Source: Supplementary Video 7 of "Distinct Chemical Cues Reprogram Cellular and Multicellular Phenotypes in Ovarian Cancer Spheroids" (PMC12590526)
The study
The authors grow human ovarian cancer cell lines in suspension over a non-adhesive agarose layer, where the cells gather into multicellular aggregates. They film the aggregates live over hours and test what calcium levels and medium pH do to their organisation. Most of the work uses the OVCAR-3 line; other lines are included for comparison.

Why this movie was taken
It is part of the comparison with other lines. It shows one aggregate of OVCAR-4, a multi-drug-resistant human ovarian epithelial carcinoma line derived from malignant ascites. Aggregates of this line were obtained after 3-4 days of suspension culture. It is filmed in liquid suspension, with no chemical treatment mentioned. Single greyscale panel, aggregate bright on a dark background; the imaging mode and any label are not stated for this movie. 83 frames; the printed clock, in whole hours, runs from 0 to 6 hr, so roughly 4 min per frame if evenly spaced. Scale bar 50 µm.

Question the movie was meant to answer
What do the individual cells and the aggregate as a whole do over several hours in suspension?

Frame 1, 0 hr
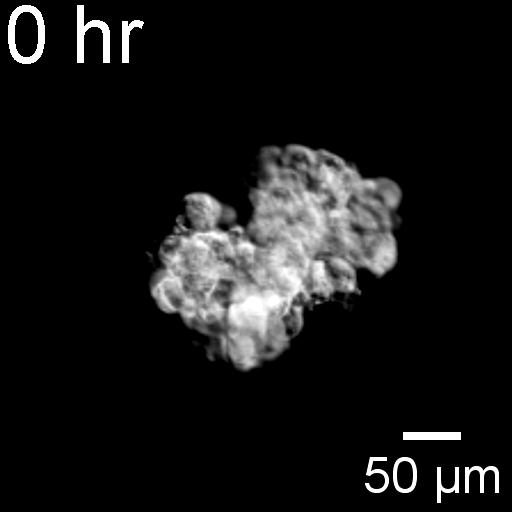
This is a cluster of ovarian carcinoma cells living without a substrate, much as such cells do in malignant ascites. With only agarose beneath them, OVCAR-4 cells cannot spread, so they hold on to each other. In epithelial aggregates generally, calcium-dependent cadherins link neighbouring cells and connect to cortical actomyosin. Strong adhesion relative to cortical tension flattens the contacts and rounds the whole into a compact, smooth spheroid, while weaker adhesion leaves cells bulging individually. Matrix such as fibronectin may also help bind them. In an earlier study on low-attachment dishes, OVCAR-4 formed dysmorphic solid clusters, whereas OVCAR-3 compacted and cavitated (PMC8358442). The movie asks whether the cells, once assembled, stay put or keep moving, rearranging, shedding or reshaping the cluster.

At the start the aggregate fits that dysmorphic type: cohesive but poorly compacted. It is about 240 µm long and consists of two lobes joined by a broad bridge with a deep cleft beside it, perhaps because smaller clusters merged and have not rounded up, though uneven growth could give the same form. Rounded cells protrude all along the edge, and one stands out beside the cleft on a narrow attachment, suggesting limited contact with its neighbours. Fine ragged material at the margins may be protrusions or cell debris. No lumen is evident, but with the contrast method unstated, the interior cannot be judged reliably. One frame cannot show whether anything is moving.

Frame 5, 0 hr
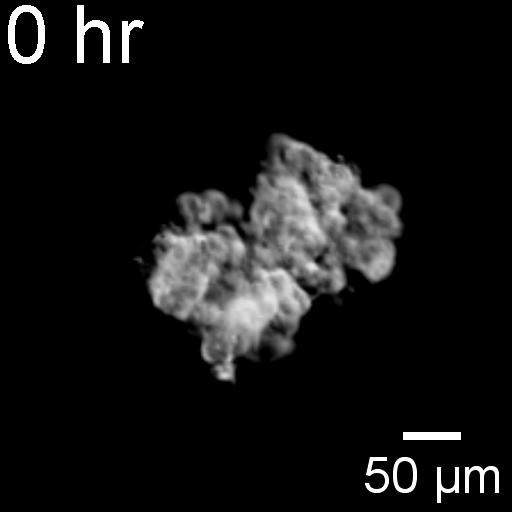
Within roughly 20 minutes the aggregate changes its profile while staying in one piece, so its parts are loosely enough joined to shift, or the whole cluster is tipping in the liquid. Tipping probably accounts for much of it: cells in the lower lobe change appearance within a single frame interval, fast for cells crawling past one another, and focus shifts too. Yet the rounded cells at the far end of the upper lobe hold their positions, so some local bending or cell movement may be superimposed.

The junction between the lobes now looks like a narrower neck with dark gaps beside it, less the broad bridge I described, although a new viewing angle could expose an existing groove. A small knob persists at the lower tip, either a cell or debris turned into view. The body beside the cleft, which I called one cell, now appears to be a small group. No cell is clearly shed, and the cluster is not rounding up.

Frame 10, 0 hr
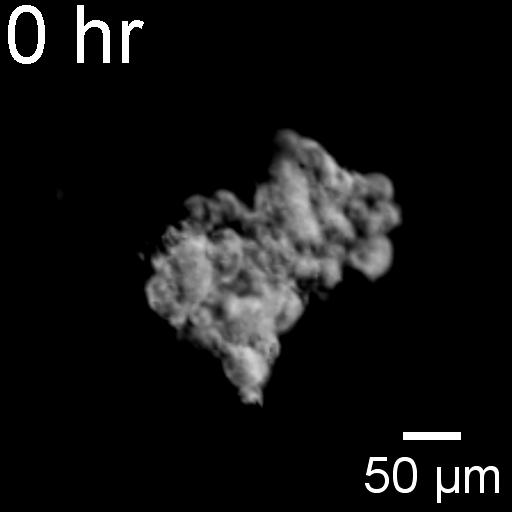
The two lobes are moving differently, so the aggregate behaves less like a rigid body than my tipping explanation implied. Over roughly 25 minutes the rounded cells at the far end of the upper lobe keep their arrangement, while the lower lobe appears to roll or twist. A rounded mass, first faint on its inner flank, becomes prominent and ends at the tip, and the terminal knob travels with that end by about 30 µm, drawing the lobe into a taper. That pace is quick for individual crawling, so a whole group of attached cells is probably being carried.

Cells around the neck probably act as a flexible hinge. Traction between neighbours, driven by actomyosin, could turn the lobe, as in other rotating epithelial aggregates, but fluid drag on loosely coupled lobes could do the same. Late in the interval a free speck about 10 µm wide drifts past at roughly 6 µm/min, so the medium is probably moving. The gap at the neck has closed in view, and the small group now bridges toward the upper lobe; overlap in projection could mimic new contact. No cells clearly detach.

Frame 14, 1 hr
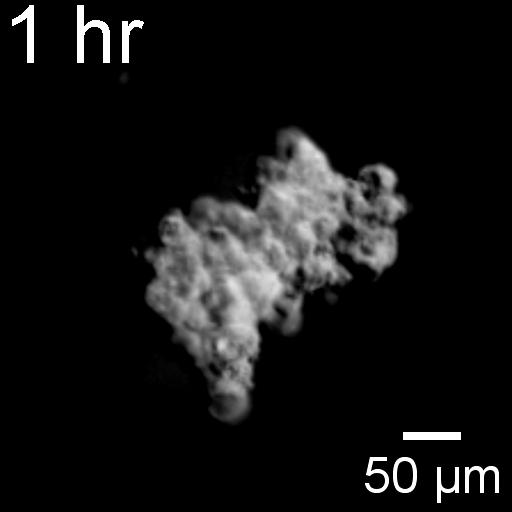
The lower tip now moves on its own: a smooth, rounded body emerges there, swings about 25 µm sideways on a narrow stalk within one five-minute interval, then returns by about 10 µm and settles beyond a granular stretch of the lobe. So quick a reversal fits a weakly anchored body swaying in fluid better than crawling. The drifting speck supports this: it passes the aggregate at about 6 µm/min while the main mass stays in place, so there is probably flow enough to push a loosely held part. At about 35 µm across and blurred, the body could be a few cells, one swollen cell or a large bleb. The granular stretch beside it may be blebbing or dying cells, but nothing here tests viability.

Texture also changes abruptly across both lobes, so tilting or a focus shift probably adds to the twist I inferred earlier. The rounded cells at the far end of the upper lobe keep their order, yet a dark gap opens between them and the main mass and persists, suggesting separation or a newly exposed groove. On the inner flank, a lobule hangs around another gap. Nothing clearly detaches, so contacts are holding the cluster together without compacting it.

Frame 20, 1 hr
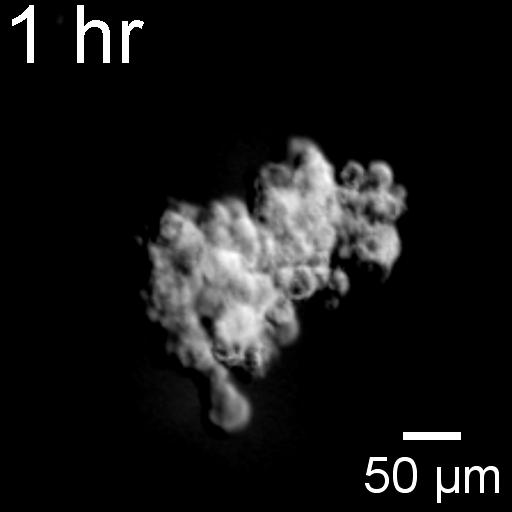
The lower lobe keeps turning gradually, and its taper separates into two parts, so cells here move as small loosely coupled groups. Over roughly 30 minutes the granular stretch swings toward the inner flank and draws up slightly behind a bright rounded mass, while the terminal body stays nearly in place, tethered by a tapering stalk. This corrects my earlier reading: the stalk runs to the lobe's outer flank, not through the granular stretch. Contraction of neighbouring cells could pull the two apart, but rolling may simply expose an existing cleft. The stalk could be a stretched cell or a strand of several.

The inner-flank lobule loses its gap and looks like a solid rounded cell or small group. Rounded cells become distinct along the upper lobe's underside, and another appears at its far end, more likely turned into view than newly divided. The far-end gap has narrowed, weakening my suggestion of separation. No detachment or overall compaction is evident.

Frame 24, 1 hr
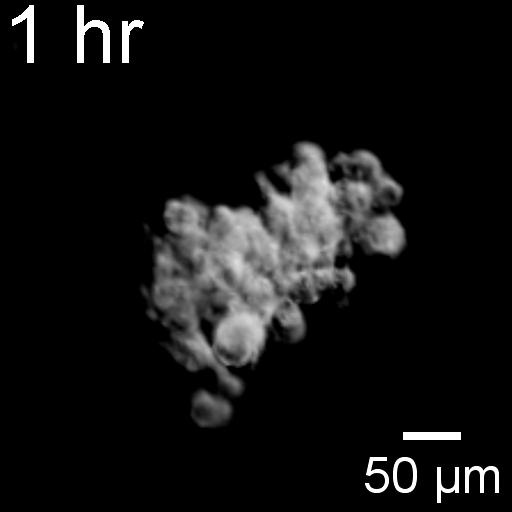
The terminal body now looks to be coming off the aggregate, the first good candidate for shedding, but its attachment may not have broken. Over about 20 minutes the stalk bends and a waist forms between a small knob at its end and the larger body; in the next frame a narrow dark gap, only about 2-5 µm wide, divides them, the body having shifted about 17 µm sideways. A faint haze still spans the gap, so a thin or out-of-focus tether could persist, though blur could also bridge it. Drag, or local contraction, acting on weak contacts at the waist could draw them apart. The division favours several cells over one swollen cell, but a bleb pinching off remains possible.

The granular stretch beside the bright mass progressively gives way to a smooth, rounded body about 40 µm across. This weakens my suggestion of dying cells there: rolling probably brought an intact cell group into view, although blebs could have retracted. A slender projection also emerges on the upper lobe's cleft side, perhaps an elongated cell or a strand exposed by rotation. The main mass stays cohesive without rounding up.

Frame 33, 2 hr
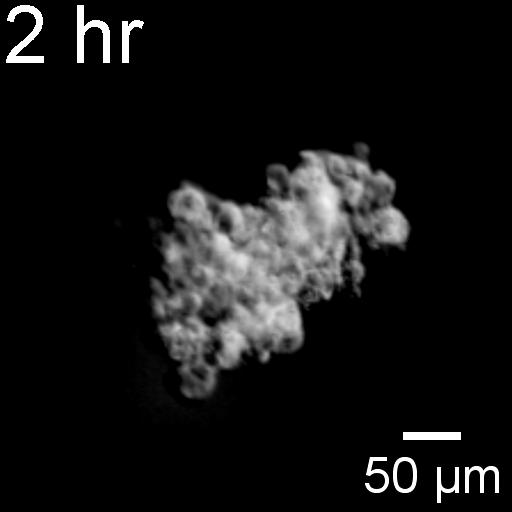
The terminal body was not shed: it reconnects with the stalk's end knob, and over roughly 45 minutes it is drawn back about 25 µm to sit against the lower lobe. A tether probably persisted out of focus or edge-on while the two looked divided. Actomyosin contraction in the stalk cells, with adhesion spreading once surfaces touch, could reel it in, but rolling could also foreshorten the stalk.

Beside it, the smooth 40 µm body becomes lumpy, consistent with several cells rather than one. It briefly appears bridged to the inner-flank lobule, a notch returns, and then the two form one continuous edge. The last step is abrupt and texture shifts across the lobe, so tilting probably contributes, and lasting fusion is unproven. A dark pore opens behind this group, then shrinks to a small dark spot.

The cleft-side projection gives way to a rounded cell, while underside cells come to hang as a ragged strand. The lower end is tidier and shorter, hinting at local compaction, but the aggregate remains bilobed and loosely packed.

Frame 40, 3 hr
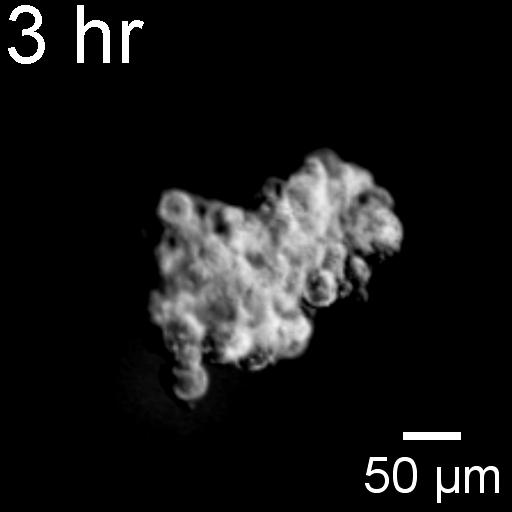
The aggregate holds its two-lobed plan through this half hour, and change is mostly local: cells resettle against neighbours rather than whole lobes swinging. At the far end of the upper lobe, the gap beside the rounded cells gradually fills and the cells blend into one granular mass. Spreading contacts could do this, though slight rolling or defocus could also hide their borders.

On the underside, a granular patch progressively resolves into a distinct rounded cell or tight group, about 30 µm across, while the neighbouring strand gathers into a knob but stays attached. Rolling into view is likely; rounding from weak adhesion, blebbing or early death is possible, and no division is seen.

The inner-flank groups keep their shared edge, making a lasting contact more plausible. The terminal body, however, again hangs below a narrow column of cells, so its earlier retraction did not bring full integration. Again, no cells clearly leave, and overall rounding remains absent.

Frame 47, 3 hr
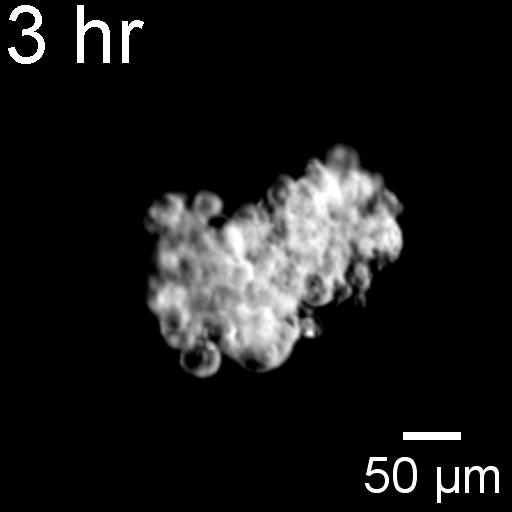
The lower lobe turns again while the upper lobe largely keeps its form, so the loose coupling between lobes persists. Over roughly half an hour the terminal body swings inward and up by about 20-25 µm to sit against the lobe. The column above it resolves into a separate rounded cell or small group. Stalk contraction could help, but this second cycle of hanging and drawing in favours flexible attachment over progressive integration.

Along the lower edge, a rounded body emerges and becomes part of a broad, smooth dome. Local compaction could smooth this edge, though rolling may have exposed it. Its dark interior and bright rim, shared by the terminal body, could reflect swelling or blebbing, or simply focus.

The inner-flank lobule dwindles to a small, barely attached knob, weakening my claim of lasting contact there. Near the cleft, rounded cells separate abruptly in view, which suggests tilting. Shedding is not established, and the aggregate remains bilobed.

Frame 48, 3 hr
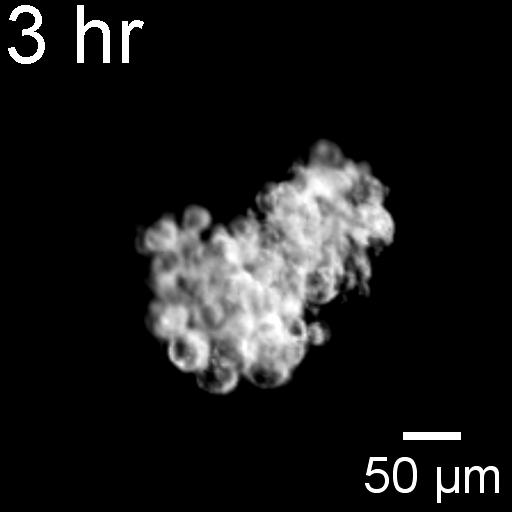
The aggregate turns by about 9° as a unit in one five-minute interval. Both lobes turn by nearly the same amount in the same sense: the upper lobe's far-end cell, the rounded cells beside the cleft and the right-hand flank all keep their neighbours, as expected for a body pivoting in fluid rather than cells migrating. The neck that flexed earlier does not bend noticeably this time.

At the lower end, the terminal body moves by about 20 µm, but the pivot alone carries it that far, so it stays put relative to its lobe. A dark-centred cell or small group beside it moves about 30 µm, roughly 10 µm more than the pivot explains, and becomes a distinct rounded neighbour. Identity is inferred from the body's dark-sided interior and granular neck, so exchange of the two cannot be excluded. The extra movement suggests a flexible attachment, though slight rolling could expose this second body.

The lower dome now bulges more separately from the terminal body, weakening my suggestion of local compaction. Several bodies share the dark centre and bright rim, making swelling of one special cell less likely than a common optical effect. The inner-flank knob stays attached, and no shedding is seen.

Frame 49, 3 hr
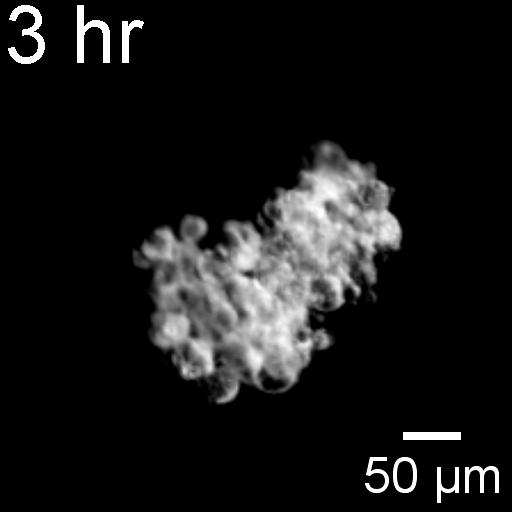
The aggregate keeps its bilobed form while drifting and pivoting slightly as one body. Cells at the upper lobe's far end, on its right flank and along the lower edge mostly move about 5-10 µm and keep their neighbours. Such coordinated motion fits weak flow carrying an attached cluster better than independent crawling.

Some local loosening may be superimposed on the cleft side, where a two-pronged cell group draws away from the rounded pair on the lower lobe, widening the notch between them, and a dark slit opens below it. Cells could be losing contact or being pulled apart by neighbours, but the lower lobe's interior changes texture too, so tilting probably exposes an existing groove.

The dark-centred cell near the terminal body loses its clear rim and turns granular, and the terminal body fades except along one edge. Rolling or focus explains both most simply, further weakening swelling, though bleb collapse is possible. The inner-flank knob stays attached, and no shedding or compaction is evident.

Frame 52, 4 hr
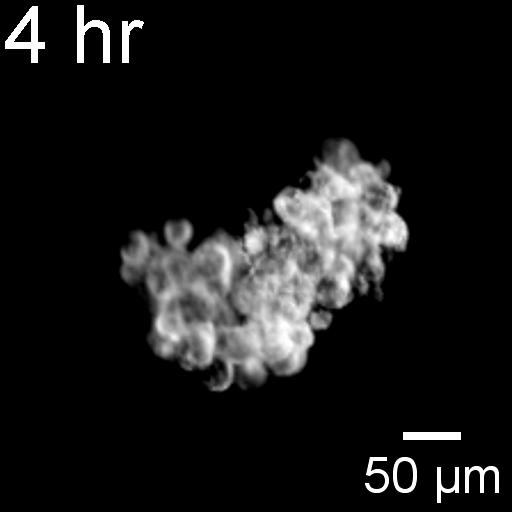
The lower lobe turns and rolls while the upper lobe keeps its orientation, so the neck still behaves as a flexible hinge between loosely coupled groups. Within about a quarter of an hour, the lower edge rises 10-15 µm, carrying the inner-flank knob up beneath the junction of the lobes, where it looks like one rounded cell. The change comes in two successive frame intervals: in each the lower lobe turns by about 4° while the upper lobe turns 2° or less the other way. That is fast for many cells crawling past each other; fluid motion probably turns the attached cluster.

The dark-rimmed dome gives way to solid rounded cells, further evidence that its rim was optical rather than swelling. The far ends also spread by roughly 10-15 µm, perhaps because the hinge straightens, though tilt could add apparent length.

At the cleft, the two-pronged group gathers into a lump, then shrinks to a bright knob as a large smooth body fills the notch beside it. The slit below disappears too, so my suggestion of local loosening there looks wrong. No cell clearly detaches, and the cells still bulge individually.

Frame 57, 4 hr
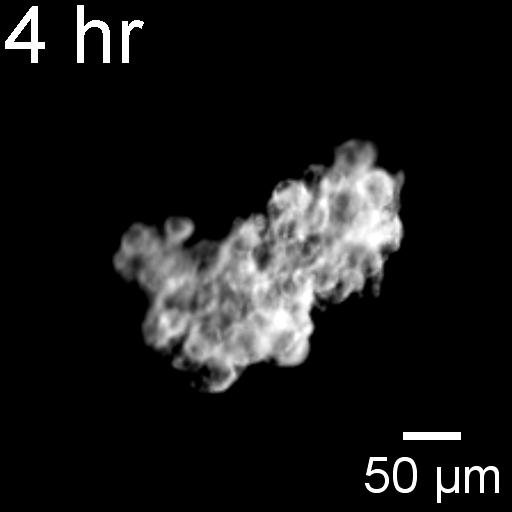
The upper lobe rolls more abruptly than the lower one, so the two remain loosely coupled. The aggregate first rolls slowly. Then, within one frame interval, cell texture changes strongly across the upper lobe and a distinct rounded cell appears near its far end, while the lower lobe largely keeps its pattern and turns by only about 2°. So sudden a change across a whole lobe fits a loosely packed group tipping in fluid better than cells migrating, though refocusing may contribute.

Before that jump, the inner-flank knob, about 17 µm across, shrinks over two or three frames to small fragments in the groove between the lobes. It probably rotates behind its neighbours or is drawn in by spreading contacts; breakup of a dying cell is possible, but no body is seen drifting away.

The large smooth body at the cleft also fades and the notch reopens, so its filling was a passing view rather than lasting contact. The small rounded cell on the lower lobe's cleft side stays attached throughout, and the aggregate remains bilobed and uncompacted.

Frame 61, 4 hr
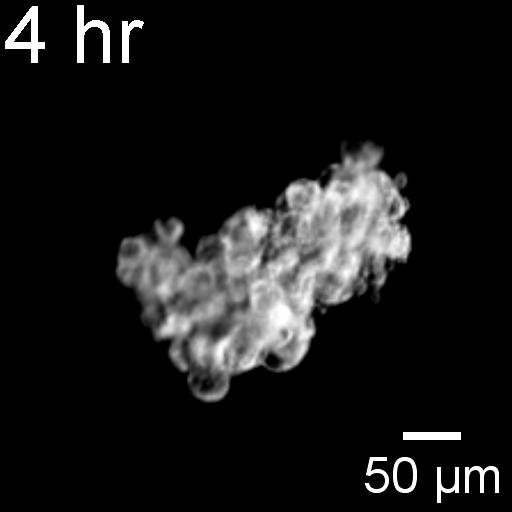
The aggregate keeps turning slowly as an attached body, exposing rounded cells on opposite flanks of the lower lobe. Over about 20 minutes, a broad rounded cell or group becomes distinct at the cleft, while a ragged crescent on the lower edge gradually resolves into a smooth sphere about 35-40 µm across on a short neck. Rolling probably brings both into view, although weak adhesion would also let the sphere round up and protrude.

The sphere keeps a dark interior and thin bright rim as its outline sharpens, and a dark pocket persists in the neighbouring dome. I dismissed such rims as optical too firmly: a large bleb, a swollen or vacuolated cell, or a small fluid-filled group is possible, though focus still contributes.

The upper lobe's far-end cell turns ragged only in the last frame. The small knob on the lower lobe changes more gradually: it is already slightly notched at the start, and the notch deepens over several frames until it looks forked. It could be two small cells or blebs turning apart in view, but tilt would suffice. No cell clearly detaches, and the cluster remains uncompacted.

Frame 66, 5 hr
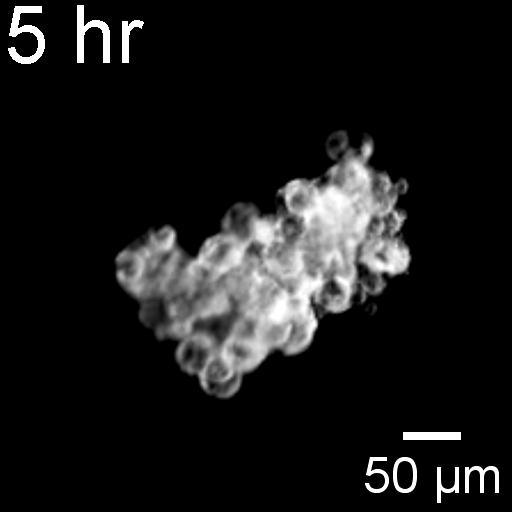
The aggregate keeps its bilobed shape while its margin resolves into separate rounded cells, showing how loosely the outer OVCAR-4 cells are packed. Over about 25 minutes, the upper lobe's ragged far end becomes two rounded bodies on a narrow attachment, the clearer about 20 µm across. The underside strand likewise yields a distinct cell or tight group about 30 µm wide. Slight tilting or a focus shift probably brings these edges into view, as the lobe's centre grows hazier; rounding through weak adhesion could contribute.

The lower sphere moves inward by roughly 10 µm and overlaps a smaller body, while the neighbouring dome loses its dark pocket. Dark centres and bright rims now appear in many edge cells, so they look more like a common optical feature than special swelling.

A small tag hanging from the underside strand becomes a ring-like body about 10 µm wide, with a gap of 2-3 µm now separating it from the strand. It could be a bleb or cell fragment pinching off, but an unseen tether remains possible. No whole cell clearly leaves.

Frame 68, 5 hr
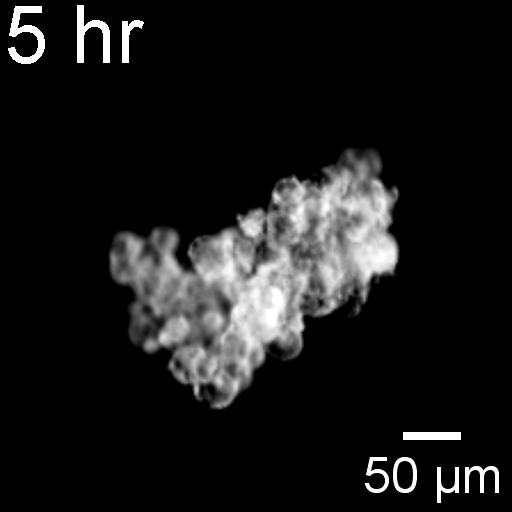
The aggregate shifts by about 10 µm and tips again as one attached body, after a few minutes in which cells mainly shift locally. In one frame interval, texture changes across both lobes, and the upper lobe's twin far-end bodies and the small flank cells give way to a hazy, ragged edge. That is too sudden and widespread for migration, though a focus shift probably contributes. The lower lobe's inner end again shows two rounded bodies with a notch between them, much like the pair that stood out there around 3-4 hr, so they have probably turned back into view rather than newly separated.

Beside the cleft, the change begins earlier: a dark-centred cell moves about 10 µm away from a bright neighbour, which rounds into a distinct knob about 20 µm across and then shows short points. Weak contact could let it stand out, and the points could be protrusions, blebs or debris. The underside cell becomes a ragged crescent with a hanging tag. The ring-like body is no longer distinct, so its shedding remains unproven. No whole cell clearly leaves, and compaction is still absent.

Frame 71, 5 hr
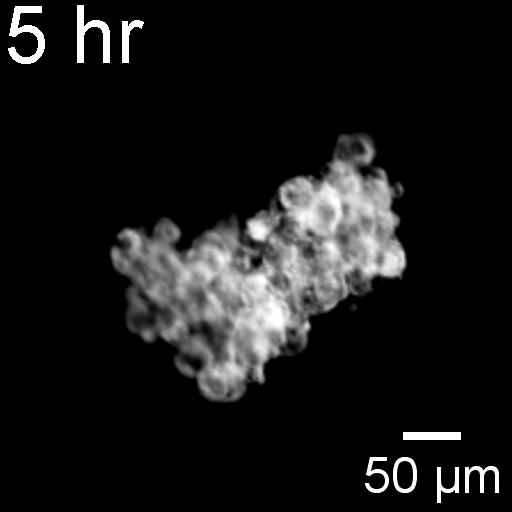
The aggregate keeps moving as an attached cluster: both lobes first drift together by about 5 µm, hold nearly still for a frame, then cell texture changes across both in one interval. So broad a change again favours motion in fluid, with some refocusing, over migration. The upper lobe's hazy far end becomes a distinct rounded body about 30 µm wide on a narrow attachment, and two rounded cells stand out on its cleft side. Limited neighbour contact would let them bulge this way.

At the lower end, several small rounded bodies give way to one smooth dome about 40 µm across. It probably turned into view, since fusion or compaction would hardly finish so quickly. A dark gap opens near the neck over several frames, perhaps an exposed groove.

The underside tag dwindles progressively, leaving an apparently isolated speck about 5 µm wide, more likely debris or a shed fragment than a cell. The bright cleft knob and the paired bodies on the lower lobe stay attached, so contacts persist without compaction.

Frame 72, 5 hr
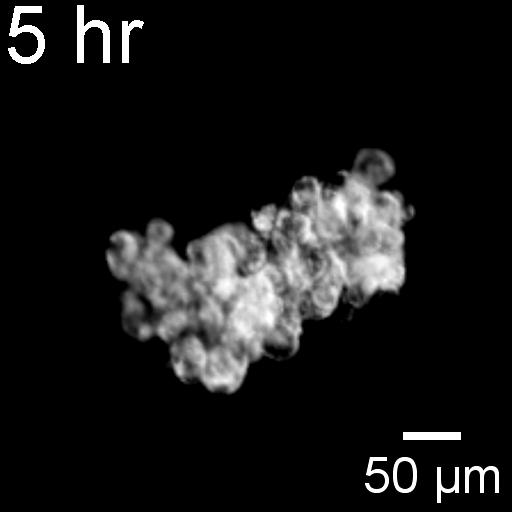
The upper lobe swings as an attached group while the lower lobe's inner end stays almost still, so the neck again acts as a flexible hinge. The upper lobe's far-end body and the small knob on its outer flank both travel about 20 µm in the same rotational sense, whereas the paired bodies on the lower lobe shift only a few micrometres. Cell texture also changes across both lobes, so rolling in fluid, with some refocusing, probably accounts for most of this. Contraction between neighbouring cells could contribute to the bend.

At the cleft, a rounded, granular cell or group about 30 µm wide now covers the dark gap near the neck. That fits an exposed groove turning out of view, though cells may have closed over it. The bright cleft knob becomes more angular but stays attached. Below the underside, a faint tag replaces the isolated speck, so a tether is possible and shedding remains unproven. The margin is still lumpy, without compaction.

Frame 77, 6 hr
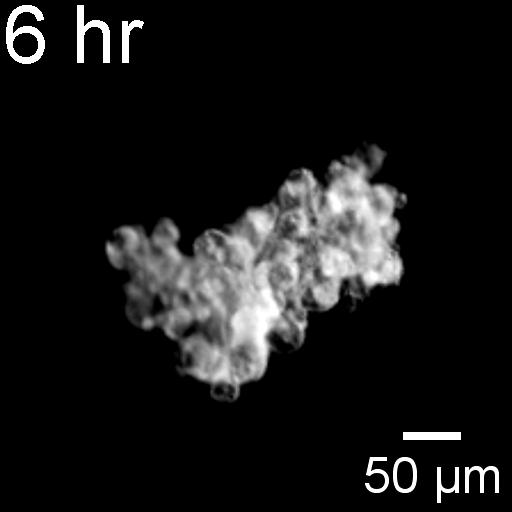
Cells at the cleft draw together, making this the best hint yet of local closing between lobes, though rolling could do the same. Over about 25 minutes, a faint projection rises beside the cleft and then sinks to fill the notch. The bright cleft knob becomes embedded in a continuous edge, and the dark gap at the neck reopens, then closes to a narrow seam. Spreading contacts or contraction between neighbours could produce this sequence, but earlier fillings here reversed, so lasting fusion is unproven.

At the upper lobe's far end, the rounded body opens into an irregular ring and progressively dwindles to a ragged remnant. A bleb or swollen cell may be deflating or breaking up, although it could be turning away or defocusing; no body drifts off. Below the lower lobe, a ring-like body about 20-25 µm across emerges early and stays attached while travelling with the dome. That shared motion suggests rolling, since the paired inner-end bodies barely move. The rest of the margin remains lumpy.

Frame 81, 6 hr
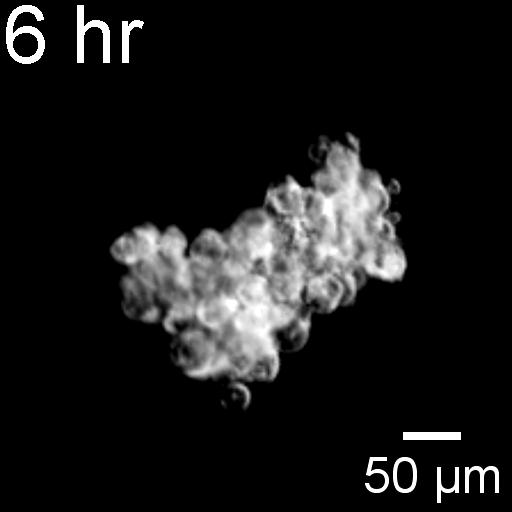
The upper lobe bends back against the lower one, and the cleft does not stay sealed, which weakens my hint of closing between the lobes. In one frame interval near the start and another at the end, the upper lobe turns by about 3° and 6° in the same sense while the lower lobe keeps its orientation, so the neck flexes again rather than the whole body tipping. Fluid motion could swing the lobe; contraction between neighbours could contribute.

A cell or small group beside the cleft stands out within the first interval as a smooth bulge about 30-35 µm wide and persists for about 10 minutes, with a notch between it and the upper lobe's rounded cell, while the seam at the neck blurs. Weak adhesion would let both bulge. In the last interval the bulge dims into the edge, that cell turns angular and texture shifts across both lobes, so rolling or refocusing probably contributes.

The ring-like body below the lower lobe first tucks against the dome, then in that last interval hangs as an open crescent joined to it only at a narrow point, with a small separate speck beside it. It is not shed, though a fragment may be.

Small rings about 10 µm wide become clearer along the upper lobe's outer flank and ragged far end. They could be blebs or fragments of dying cells, though viability is untested.

